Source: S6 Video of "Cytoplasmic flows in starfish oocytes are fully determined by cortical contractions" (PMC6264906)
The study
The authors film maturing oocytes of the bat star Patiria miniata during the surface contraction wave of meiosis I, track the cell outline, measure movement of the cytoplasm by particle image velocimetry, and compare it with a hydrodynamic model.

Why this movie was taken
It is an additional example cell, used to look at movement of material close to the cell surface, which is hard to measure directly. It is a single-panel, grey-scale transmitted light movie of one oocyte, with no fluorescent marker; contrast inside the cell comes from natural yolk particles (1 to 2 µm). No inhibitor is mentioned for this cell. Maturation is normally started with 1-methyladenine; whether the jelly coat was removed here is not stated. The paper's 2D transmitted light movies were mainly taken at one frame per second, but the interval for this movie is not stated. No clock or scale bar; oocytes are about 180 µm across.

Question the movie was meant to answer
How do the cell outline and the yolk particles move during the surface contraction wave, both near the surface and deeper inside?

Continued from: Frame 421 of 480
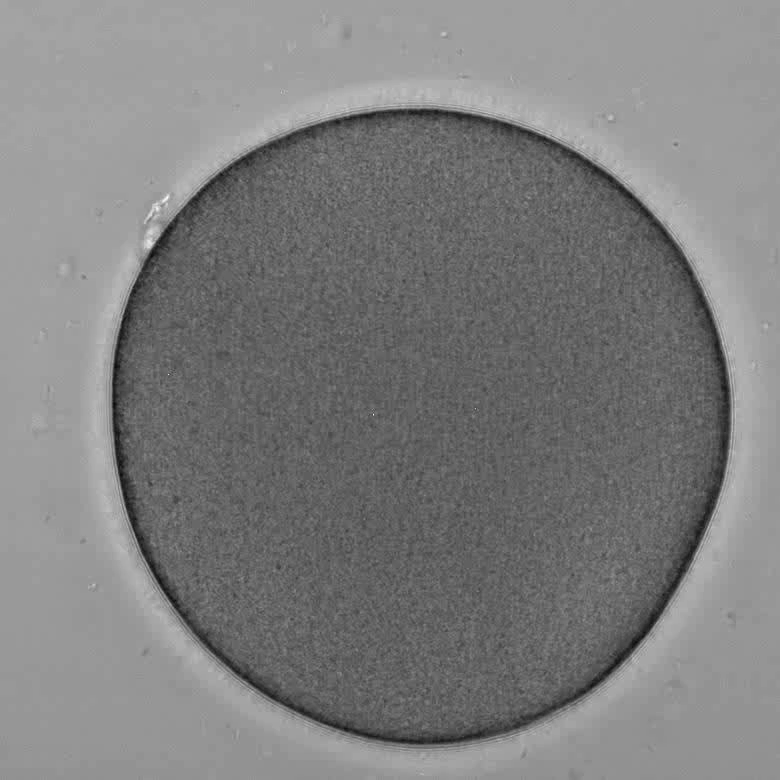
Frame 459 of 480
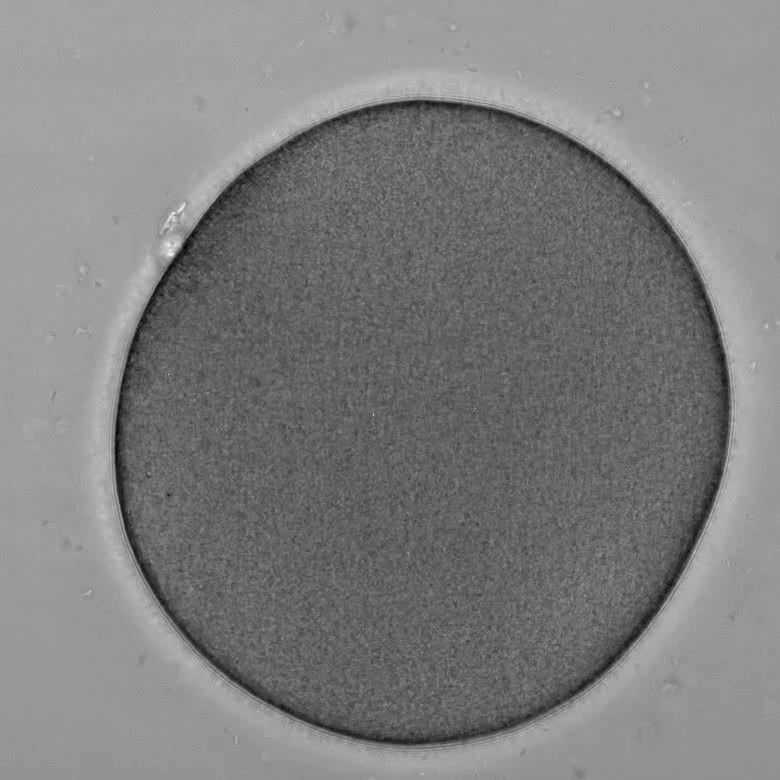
The egg's animal cortex is contracting as the wave reaches its end point. The two flat stretches that travelled up from the vegetal side have merged at the pole, which changes from convex to nearly flat and moves in by about 6 µm, while the egg widens by about 5 µm across the animal-vegetal axis. The same late flattening, with a dark layer beneath it, appears at one pole in the authors' main example oocyte, and in their oocyte with labelled actin and myosin the cap that flattens carries the brightest actin. Concentrated actomyosin is therefore the likely cause here, though this cell has no marker.

Fine dark streaks roughly perpendicular to the surface appear beneath the flattened cortex near the debris, then farther along the flank. They could be wrinkles in a shrinking surface seen obliquely, or actin bundles and aligned granules, though a focus change could also reveal them. The polar body has rounded up into a bright sphere about 8 µm across that rides inward with the cortex. No new furrow forms, so nothing indicates meiosis II.

Deep yolk still moves away from the pole, but the stream slows to about 12 µm/min beneath it and 7 µm/min in the middle of the cell.

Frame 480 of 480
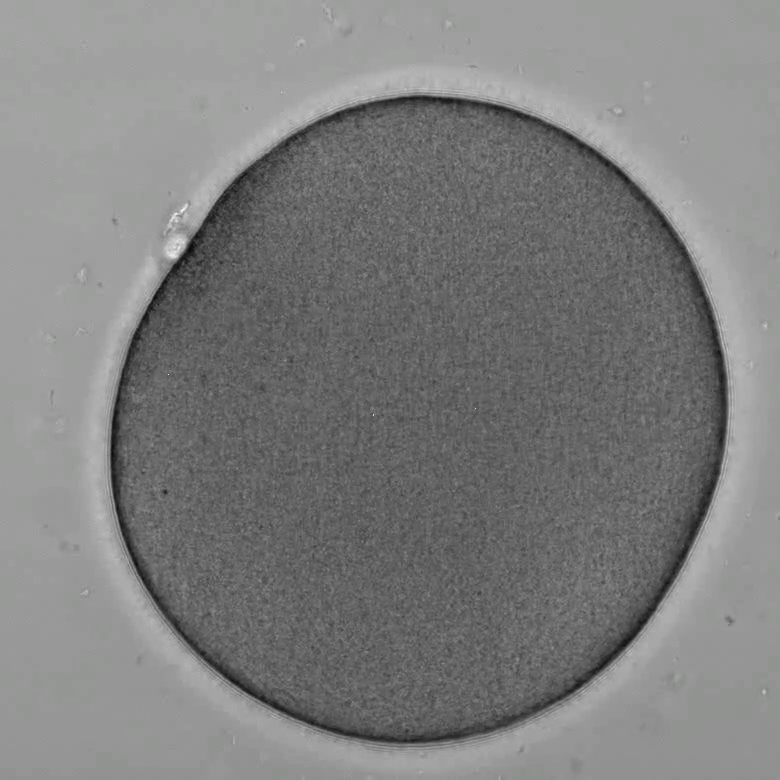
The egg's animal cortex keeps pulling inward, so the movie ends with the animal pole still under tension and not fully relaxed. The flattened flank sinks about 2 µm further and becomes flat to barely concave at the polar body, with a blunt shoulder at each end. The change builds gradually and is slowing, more like sustained contraction coming to a hold than a sudden snap. The dark, rough layer beneath it persists and spreads along the flank, consistent with a shrinking, wrinkling surface, though tilt could also contribute. The rounded polar body follows the surface inward, as an attached cell would.

The outline elsewhere hardly changes, and the far lower flank remains straight. With little further shape change the yolk is coming to rest: the deep stream away from the pole falls to about 4 µm/min in the middle of the cell, near-surface yolk on the inclusion's side to about 3 µm/min, and the dark inclusion gains less than 1 µm. Flow fading as the wave ends supports the view that moving cortical tension drove it.

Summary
The oocyte sends a travelling ring of cortical tension from the vegetal to the animal pole while it divides very unequally. In other work on starfish oocytes, falling Cdk1-cyclin B activity releases RhoA and myosin II in such a band (PMC5636809). No marker shows these molecules here. The time label and scale bar on the authors' flow movie of this same cell give about one frame per second and a cell about 205 µm across. From 1 to 181 the outline hardly changed. Slow narrowing led to paired flattening around the vegetal cap by 286. The ring was near the equator by 339, when the cell was about 12% longer along the animal-vegetal axis than across it, and closed on the animal pole between 397 and 459. A shoulder rose beside the debris at about 300, well ahead of the ring, and became a pale lens with a dark inner edge by 378, probably the first polar body, which rounded up to about 8 µm. The animal cortex then flattened and stayed flat to 480.

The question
Outline: the cell lengthened by about 10 µm along the animal-vegetal axis and narrowed by about 15 µm across it, then reversed as the ring moved on, ending about 11 µm shorter along that axis than at the start. Yolk: there were two circulations in opposite directions. Before visible deformation, deep yolk streamed toward the animal pole, fastest (about 15 µm/min) near frame 150, and returned under the cortex, mainly on one side. The flow stopped and reversed near frame 270, as the ring formed. During the wave, deep yolk ran toward the vegetal side at 15 to 19 µm/min, and up to 28 µm/min beneath the animal pole near 410, while near-surface yolk ran toward the animal pole at about 3 to 10 µm/min. It nearly stopped by 480. The dark inclusion agrees: about 24 µm away from the animal pole until about 270, then about 20 µm back. Opposite movement of centre and edge rules out rolling as the main cause. Flow that stayed fast around 350, when the shape briefly stopped changing, suggests that cortex sliding along the surface contributes. One plane cannot show the flow in three dimensions.

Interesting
1. The animal cortex stayed flat after the ring arrived (459 to 480), above a dark, rough layer. The authors' main example cell does the same for minutes. Elsewhere the band switches itself off behind the front (PMC5636809), so the animal pole may lack this off switch, or its actin may hold tension. A Rho-GTP or myosin II reporter, with a ROCK inhibitor added after extrusion, would test this.

2. Yolk streamed toward the animal pole for about four minutes before the outline clearly changed. Animal tension below vegetal tension, reported before bulging (PMC3832532), could drive it, and so could early vegetal contraction too weak to deform the cell. Confidence in the flow is high, in its cause low. Tracking cortical markers at both poles before the wave would separate these. The slight animal-vegetal flattening at frame 1 may be the collapse reported some minutes before bulging in that study, though contact with debris is not excluded.

3. The inclusion returned to within about 4 µm of its starting place relative to the cell. Yolk displacement may be largely reversible, because the pre-wave and wave flows cancel. It could also be chance for one particle. Tracking injected beads in 3D, with surface markers to subtract rotation, would decide.

